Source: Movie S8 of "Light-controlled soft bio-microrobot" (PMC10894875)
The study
The authors work with the living single-celled alga Euglena gracilis, a soft, flagellated, light-sensitive cell about 50 µm long and 9 µm wide, which they call an "Ebot" when they try to use it as a microrobot. They test how blue LED light (450 nm) affects its swimming and its body shape.

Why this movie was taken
It is one of a set comparing cells in confined microfluidic channels with and without light. Here the channel is curved and made of PDMS; its width is given as 3 µm in the text but 5 µm in the figure legend. After a title card, two panels are stacked: top "Without light", bottom "With light" (3000 lx according to the text, whole field lit). Both are labelled 40X, with 10 µm scale bars. These are microscope images with no fluorescent marker described; the cells are unmodified and contain chlorophyll. Dashed coloured arrows are drawn on by the authors. No clock is printed, and playback speed is not stated.

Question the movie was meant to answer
How does a cell move and change shape in a narrow curved channel, and does this differ with and without light?

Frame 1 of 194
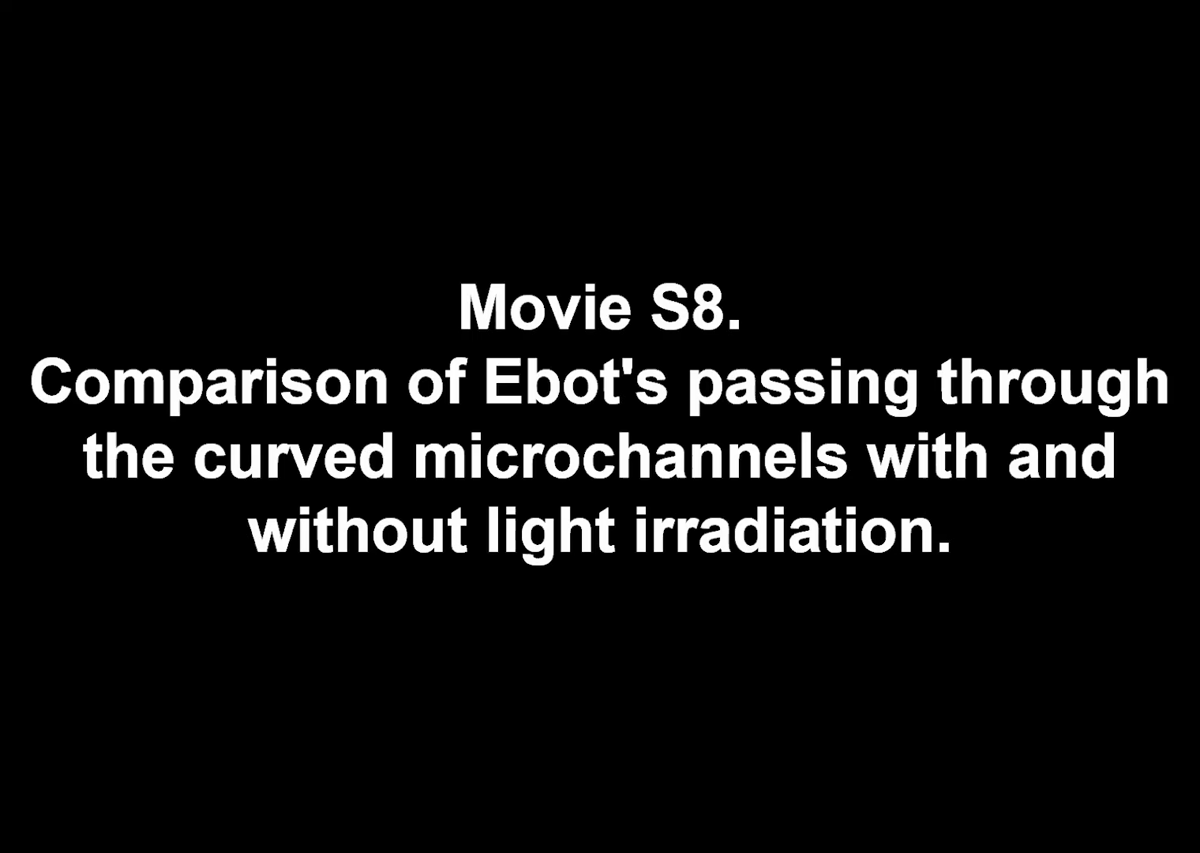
Euglena gracilis is a single swimming cell that also has a second way to move, because its surface can change shape. A flagellum at the front normally pulls the cell along as it rolls. Beneath the plasma membrane lies the pellicle, made of interlocking protein strips backed by microtubules. When neighbouring strips slide past one another, the surface shears and the cell can bulge, shorten or bend at nearly constant volume, a movement called metaboly. In other studies, tight confinement hampers the flagellum and provokes travelling bulges that push on the walls and let the cell crawl.

Blue light enters this system through a photoactivated adenylyl cyclase in the paraflagellar body beside the flagellum. Light makes this enzyme produce cAMP, which alters flagellar beating and turning, and strong light is also known to trigger changes in body shape. The chloroplasts absorb the same light, but photosynthesis probably acts too slowly to steer the cell.

A channel 3 or 5 µm wide should squeeze a 9 µm cell, and the curve also forces it to bend. The comparison asks whether lighting the whole field changes how the cell deforms and advances. This frame is only the title card, so no cell is visible and its starting state is unknown.

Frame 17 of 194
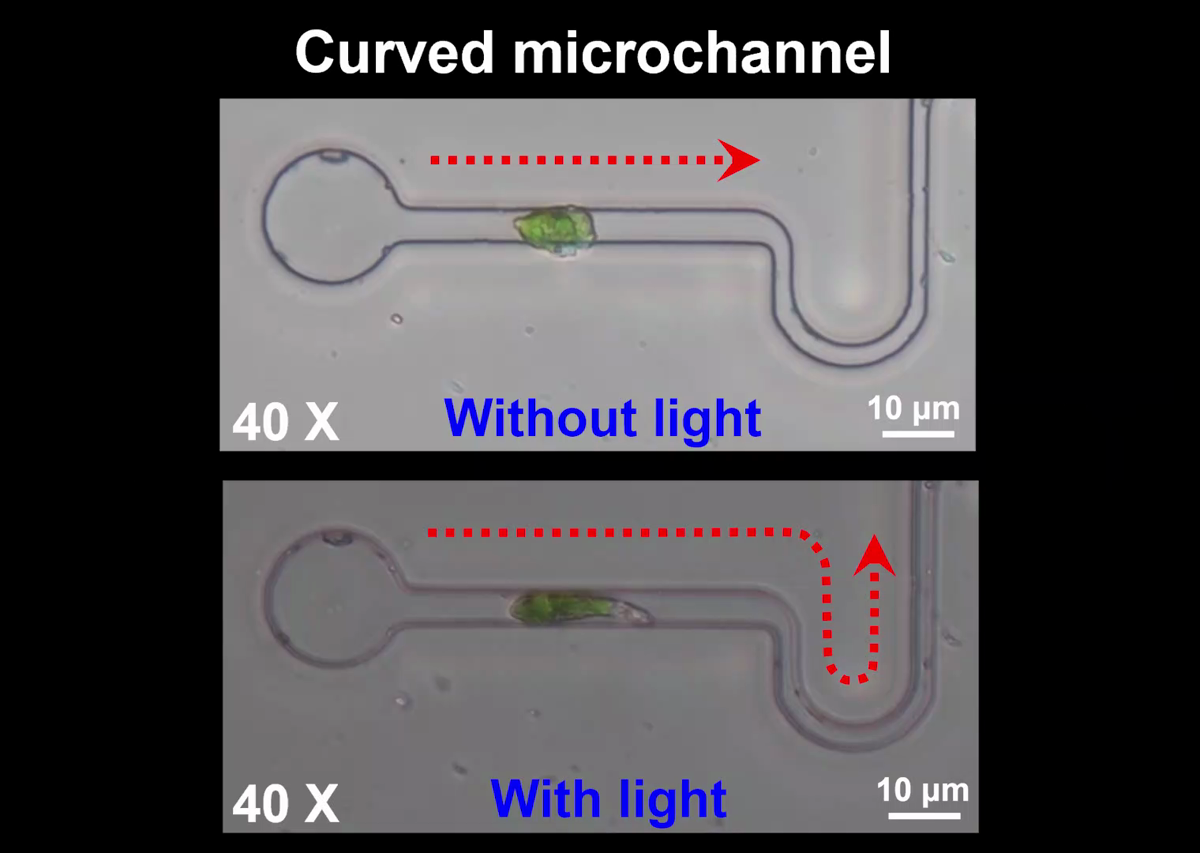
Both cells already sit in the straight part of the channel, between the round chamber and the bend, but in different body shapes. The unlit cell is short and plump, about 12 µm long by the scale bar, and fills the channel to both walls. Its pellicle strips have probably slid to shorten and widen it, packing the chloroplasts into a compact mass. The cell in the light panel is stretched to about 19 µm, with chloroplasts crowded in the rear part and a clear, tapered end reaching toward the bend. No eyespot or flagellum can be made out, so which end is anterior is uncertain.

Metaboly cycles through both shapes and no blue illumination is visible yet, so one view cannot credit the difference to light. This is the first view of the cells, so movement cannot be judged; the arrows are the authors' routes. The channel also narrows, from about 5 µm here to roughly 3 µm around the bend, which may explain the two quoted widths and means the hardest squeeze lies ahead. By these bars both cells are far shorter than the typical 50 µm, so either they are contracted or the scale is off.

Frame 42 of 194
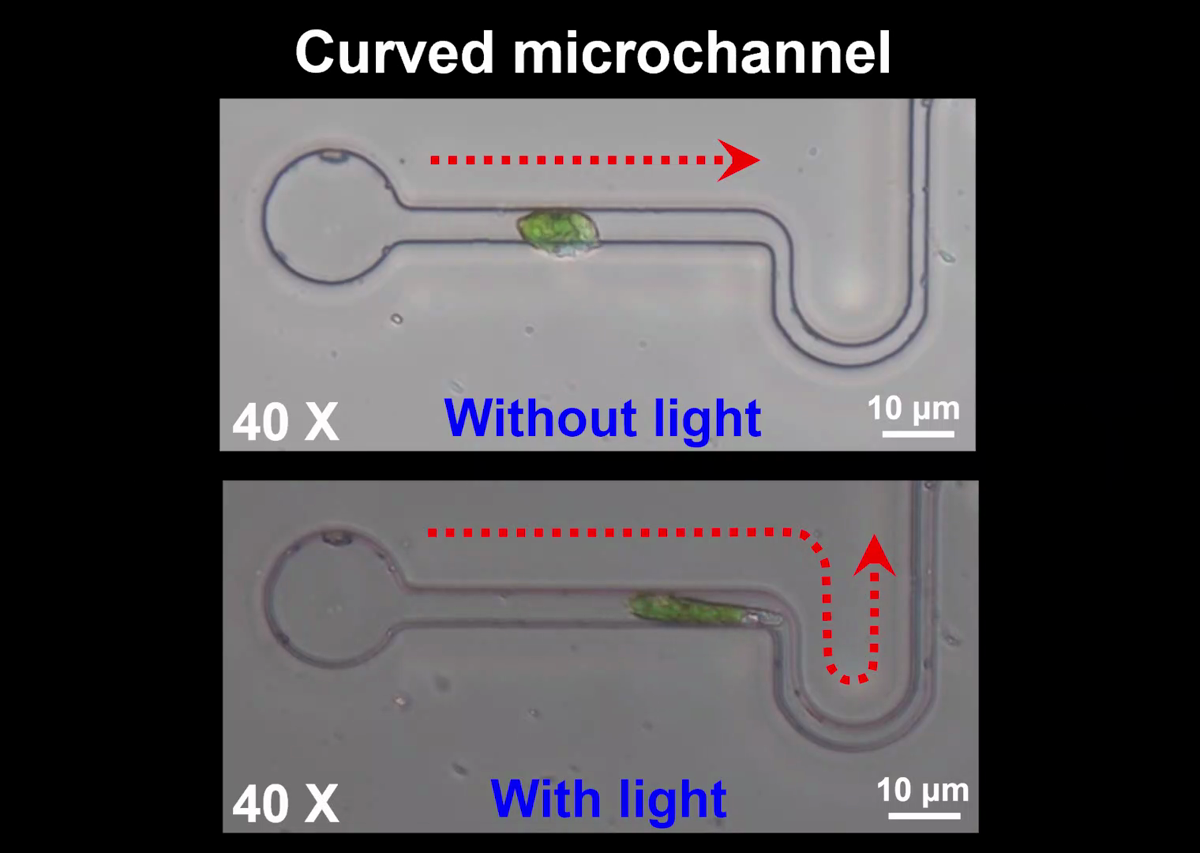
The two cells now separate in behaviour: the light-panel cell comes out of the chamber and travels, while the unlit one bends, then rounds up. The light-panel cell begins rounded in the middle of the chamber, with no clear end projecting. Pellicle sliding probably stretches it, a clear end enters the channel mouth first, and within a few frames the cell is about 20 µm long. It then slides to the start of the bend without an obvious travelling bulge, its rear advancing about 32 µm once inside. That suits flagellar pulling better than peristaltic crawling, and its tip swinging from one wall to the other could be rolling, though no flagellum is resolved. No blue light is visible anywhere in this run, so the trip cannot be called light-driven.

The unlit cell starts already inside the channel mouth, about 14 µm long. It stretches to about 21 µm, partly by sliding its rear back, arches with its tip across the wall outline, then shortens to a plump body spanning the channel, its centre only about 12 µm farther on. Pellicle sliding probably drives both shape changes. The two cells therefore did not start from the same place or shape, and the tip crossing the wall suggests imperfect confinement.

The earlier view was not the starting state: both panels jump back together, and each cell later passes through that same pose, so it was a still placed before the clip.

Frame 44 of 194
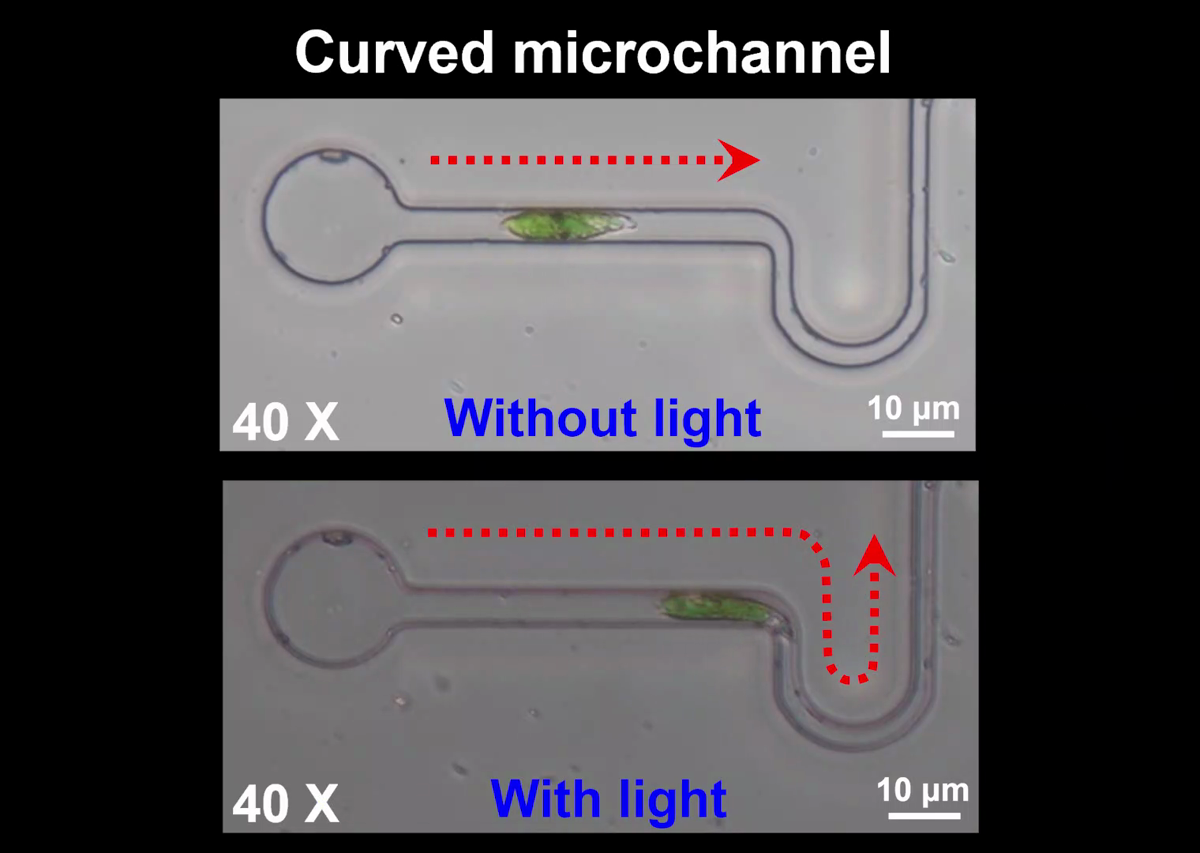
The unlit cell reverses its rounding: it lengthens from about 13 to 19 µm and thins until it no longer overlaps the wall. Its pellicle strips have probably slid back, pushing cytoplasm toward both ends. The front gains about 5 µm, but the rear slips back about 1 µm, so the cell centre advances only about 2 µm. A crawling cell would need to hold its rear against the walls, and that hold is imperfect here.

The other cell brings its rear forward about 5 µm while its clear tip bends into the narrower channel, so it is folding around the corner, which its pliable pellicle allows. Blue light floods this field only briefly, the first exposure this cell receives, and more than half of the rear's advance is already visible during the flash. The tip also moves forward during the flash, so there is no rounding or recoil. In other work cAMP in Euglena rises within about 100 ms of light (PMC13024336), so the cyclase could act quickly, but the cell was already travelling at a similar pace before the flash.

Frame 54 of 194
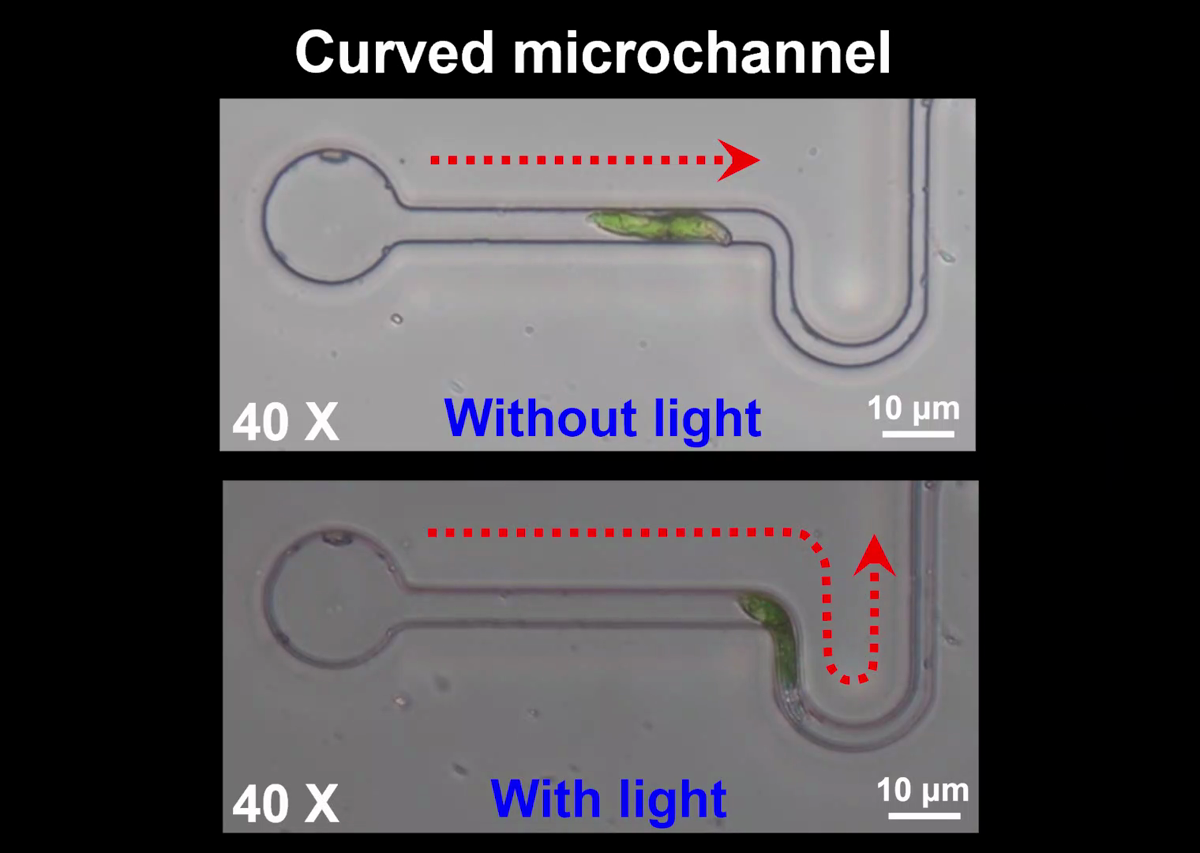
The lit-panel cell now threads into the narrow channel. Its clear end leads down past the corner and the chloroplast-packed body follows, bending through roughly a right angle. The body thins to about 3 µm inside the narrow part while the rear, still in the wider channel, stays plumper. Cytoplasm and chloroplasts are probably being reshaped as they enter, with the pellicle strips sliding to allow it. Wall pressure alone could impose this shape, so active metaboly is not required.

The unlit cell stretches first, its front gaining about 4 µm while its rear stays nearly still, then travels as a slender body about 22 µm long before its tip bends toward the wall. Steady travel without a passing bulge again suits flagellar propulsion, though no flagellum is resolved.

Both cells advance about 11–13 µm, so the unlit cell's earlier lag looks like a pause during rounding rather than an inability to travel. No blue illumination is visible during this stretch, and any lasting effect of the flash cannot be separated from ordinary swimming.

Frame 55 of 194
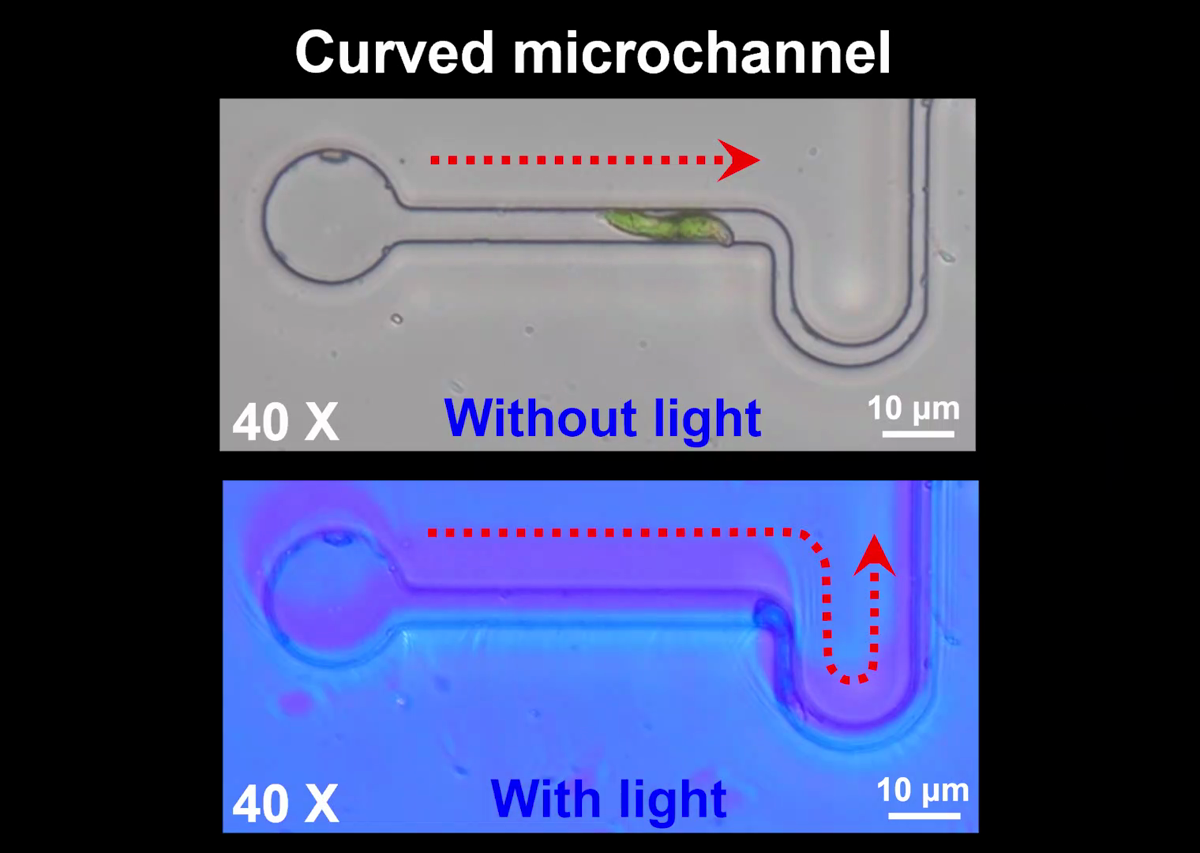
The blue light returns just as the cell in the light panel is pulling its rear around the corner. The chloroplast-packed rear advances about 2.5 µm, while the body stays bent, with most of its length in the narrow part. The outline of the clear tip can still be followed through the flood and gains well under 1 µm, so the cell shortens by about 2 µm, to roughly 20 µm, rather than moving forward as a whole. Photoactivated cyclase could already be making cAMP, but the rear was coming forward before this flash, so the step may simply continue that passage. This second flash suggests the cell receives light in bursts rather than continuously.

The unlit cell brings its rear forward about 1.5-2 µm while its bent tip, against the wall, gains barely 0.5 µm, so it shortens to roughly 18-19 µm. Pellicle sliding or buckling behind a hindered tip could do this. Because both rears move similarly, this interval shows no distinct light response.

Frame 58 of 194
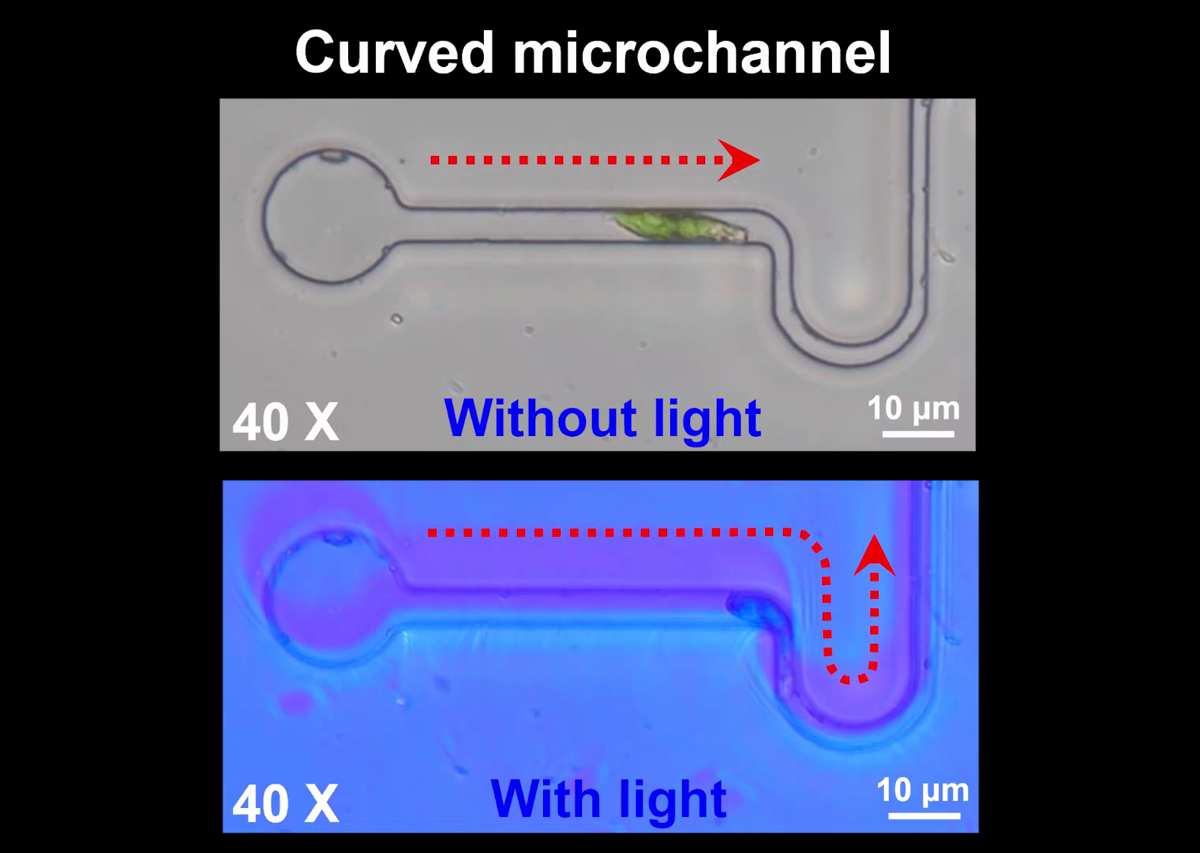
Under sustained blue light, the cell in the light panel stops advancing and draws back at both ends. Its clear tip first withdraws about 4 µm up the narrow channel, shortening the cell to about 17-18 µm. The tip then stays put while the chloroplast-packed rear slides toward the chamber by about 4 µm in all, becoming plumper in the wider part as the section beyond the corner thins, so the cell returns to about 20 µm. Pellicle sliding probably pulls the front in and then pushes cytoplasm backward, but altered flagellar beating through light-driven cAMP or relaxation out of the squeeze could contribute. The retreat begins after the light returns, so a light response is plausible, but one reversal cannot establish it. The illumination now persists, so my suggestion of brief bursts was too strong.

The unlit cell first brings its rear up about 2 µm, shortening to roughly 17-18 µm; its bent tip then straightens and gains about 2 µm while the rear slips back about 1 µm. With its body touching both walls, this resembles one crawling step driven by metaboly, though flagellar pulling remains possible.

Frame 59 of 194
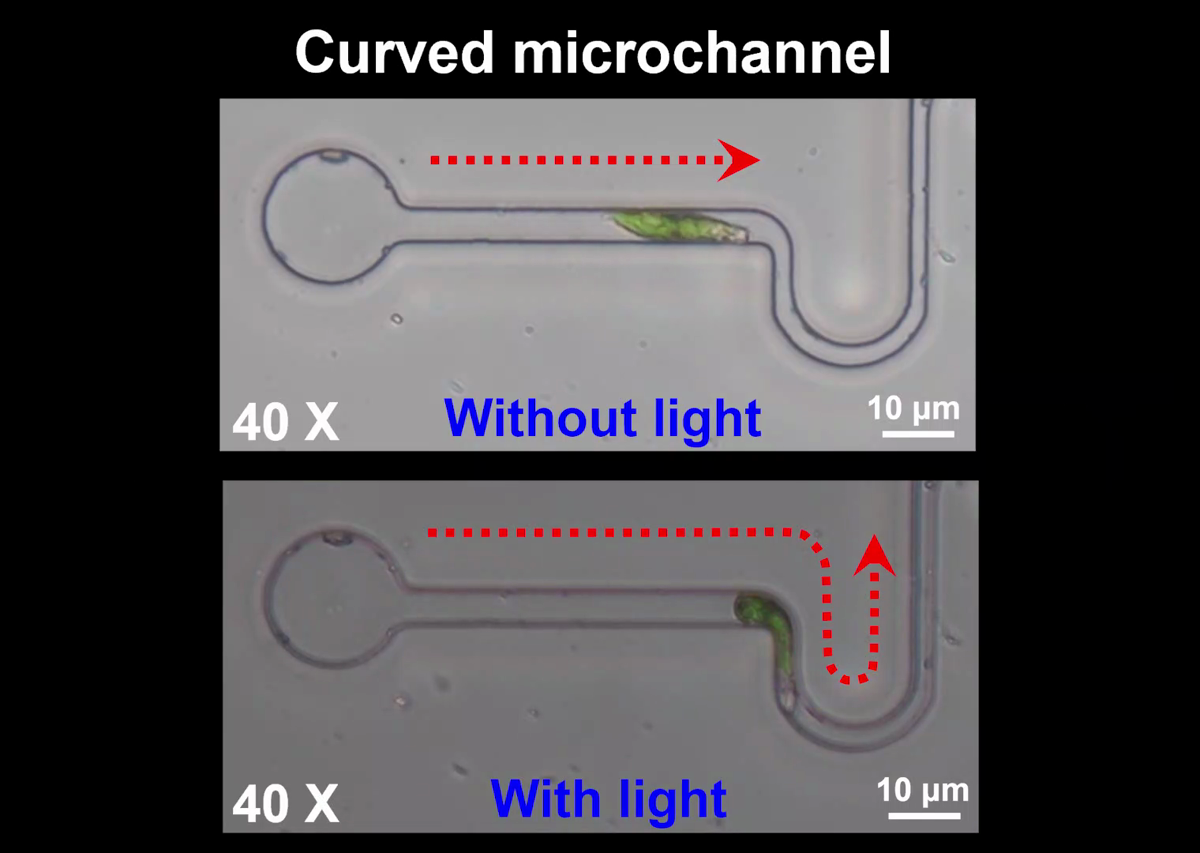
The blue light goes off, and the cell in the light panel turns from retreat to advance while still wedged around the corner. Its rear and its clear tip each sit about 1 µm farther forward than under the light, so the body keeps a length of about 20 µm and moves as a unit. The tip lies about 13-14 µm down the narrow channel, near the start of the U-bend, still about 2 µm short of where it was before the exposure, with the chloroplast-packed rear plump in the wider part. The backing-out under blue light was therefore real but partial, and the cell never left the narrow channel. The pellicle lets cytoplasm shift within a body gripped by the walls.

A reversal at light-off would fit a light response, but a 1 µm step across a lighting change is weak evidence. In other work, Euglena cAMP falls back to its dark level within about a second of darkness (PMC13024336), so a quick release from such a signal is possible. The unlit cell holds its shape and position, its tip still at the corner.

